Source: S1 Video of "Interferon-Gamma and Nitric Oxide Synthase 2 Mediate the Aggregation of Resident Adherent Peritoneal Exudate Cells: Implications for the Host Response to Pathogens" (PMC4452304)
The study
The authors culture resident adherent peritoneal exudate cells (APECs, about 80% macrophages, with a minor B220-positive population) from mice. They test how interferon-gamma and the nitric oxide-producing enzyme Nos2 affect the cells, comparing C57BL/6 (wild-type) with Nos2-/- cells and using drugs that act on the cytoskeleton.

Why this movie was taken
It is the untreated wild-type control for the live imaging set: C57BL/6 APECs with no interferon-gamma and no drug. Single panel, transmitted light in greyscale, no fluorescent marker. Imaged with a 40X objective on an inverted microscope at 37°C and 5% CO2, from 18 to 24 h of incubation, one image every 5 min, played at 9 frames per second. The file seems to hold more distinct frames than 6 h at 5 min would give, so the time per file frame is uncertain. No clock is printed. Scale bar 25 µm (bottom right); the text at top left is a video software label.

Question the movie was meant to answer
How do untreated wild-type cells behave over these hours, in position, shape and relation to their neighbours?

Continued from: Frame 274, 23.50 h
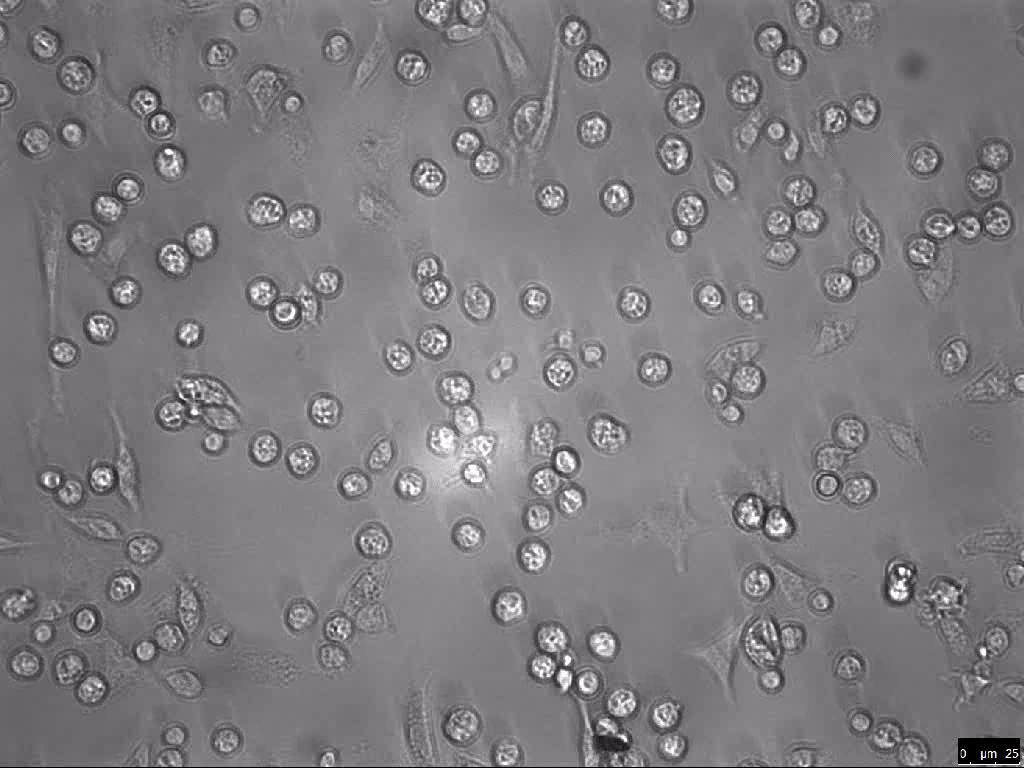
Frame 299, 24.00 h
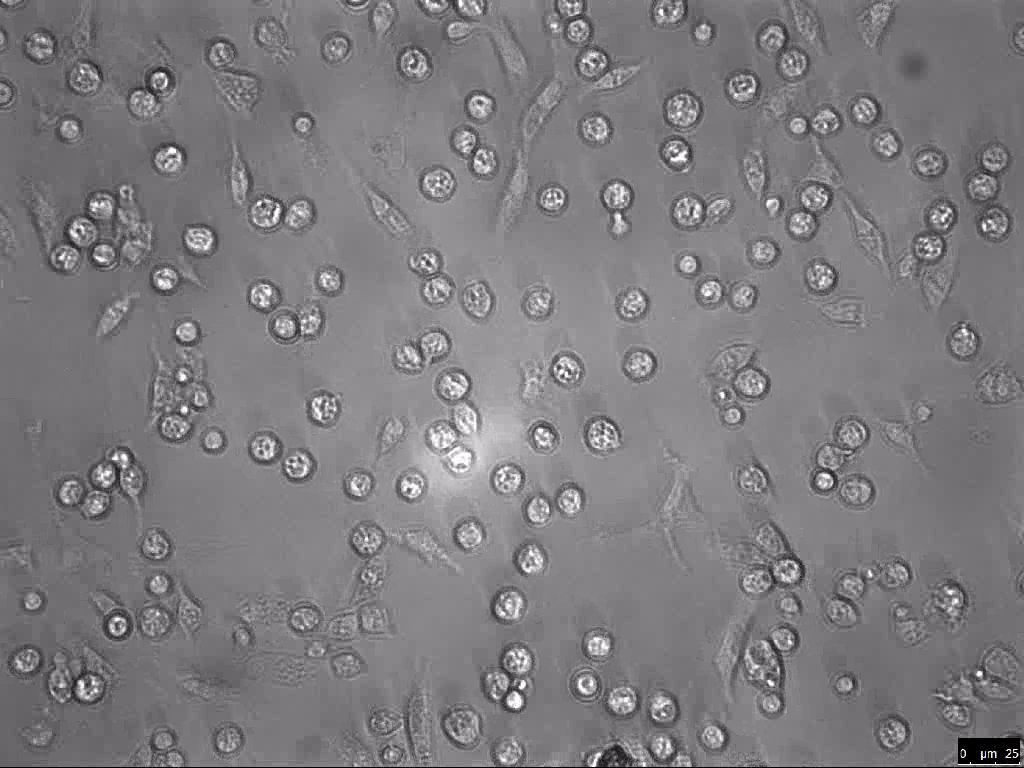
The wild-type macrophages finish as they began, reshaping individually with changing contacts and no common heading. On the left, round cells leave a loose line and gather into a tight group of four by 23.92 h, while granular cells spread beside them. The long thin cell near the left edge shortens its lower process from about 23.88 h and has only a short sheet left at 24 h, so its rear is drawn in over a few images.

Below that group, a granular cell that had rounded up against a flattened neighbour by 23.54 h flattens beside it from about 23.72 h, as expected if adhesion and actin protrusion restart. Bright bodies stay among these cells, but engulfment remains unproven. Below right of centre, the cell with the large internal compartment rounds further, its contents shifting from image to image, then lengthens slightly from 23.88 h.

The central group tightens to four cells, probably as an irregular member rounds up around 23.84 h. The anchored triangular macrophage narrows into an upright spindle in place, while the multi-armed sheet keeps its arms. The spiky cell on the right keeps its ruffled outline to the end, so it is more likely an unusually ruffled or blebbing cell than one breaking up. Over six hours on this clock, untreated cells remain dynamic without forming large aggregates.

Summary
Untreated wild-type peritoneal cells, mostly macrophages, act as individuals that repeatedly spread, polarise, retract and round up. Actin protrusion, integrin adhesion and myosin contraction are the probable drivers, but none is labelled. Compact round cells outnumber thin sheets, spindles and tailed cells throughout, although automated counts of them fall from about 170 to 120; some of this may be fading contrast, not spreading. Many round cells hardly move: roughly 70 sites hold one for more than half of the images. A minority travel. Small round cells shift between neighbours (18.56 h), and one refractile cell climbs four to five cell widths by 19.97 h, turns back and crosses six to seven by 20.48 h. Larger macrophages mostly reshape in place. The vacuolated macrophage stays round for about two hours, then flattens by 20.01 h. Long processes form and are lost, some between two images, others over several (21.26–23.09 h). The central cluster trades members, loosens by 22.71 h and ends as four cells. At 24.00 h there are small groups and spindles, but no large aggregate.

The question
Untreated cells stay dispersed and change shape continually. Many keep their place for hours, most macrophages remodel locally, and a minority travel with no common heading. Spreading is reversible: rounding and re-extension run in parallel. Many contacts break and re-form, although a few groups last for hours, and cells can lie across each other's thin sheets (20.42 h). The movie answers the question clearly as description, but only partly in numbers. The file holds 107 distinct images; at the stated 5 min these would span nearly 9 h, so speeds are unreliable, and shape cannot separate B cells from rounded macrophages. Alone, it cannot show effects of interferon-gamma or Nos2.

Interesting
1. Some round cells hold their site through nearly the whole movie: 14 of 158 starting positions were occupied in at least three quarters of the images, against none of 400 random positions. Frequent occupancy makes swapping unlikely, so confidence in the staying is high. Small but firm adhesions may hold them; in other work, high αMβ2 integrin on resident peritoneal macrophages restrains their migration (PMC6262406). Interference reflection imaging, with αM blocked, would test this.

2. Processes are lost in different ways: the tail beside the central trio goes within a few images (22.0 h), a spindle thins into a faint sheet (21.93–22.03 h), and a triangular cell draws its process in gradually (22.87–23.09 h). Rear adhesion strength may decide which. Confidence is high for the shapes and low for the mechanism. Imaging at seconds with LifeAct and paxillin reporters, with or without myosin inhibition, would test it.

3. A dense dark body repeatedly enters and leaves at the lower edge from about 19.85 h, and at 20.48 h it lies inside a cell with a pointed tail. It could be engulfed dead material, or pigment or debris being carried. Confidence is moderate that a living cell carries it and low for its nature, as no uptake was seen. Annexin V, a death dye and a pH-sensitive label on dying cells would help distinguish these.

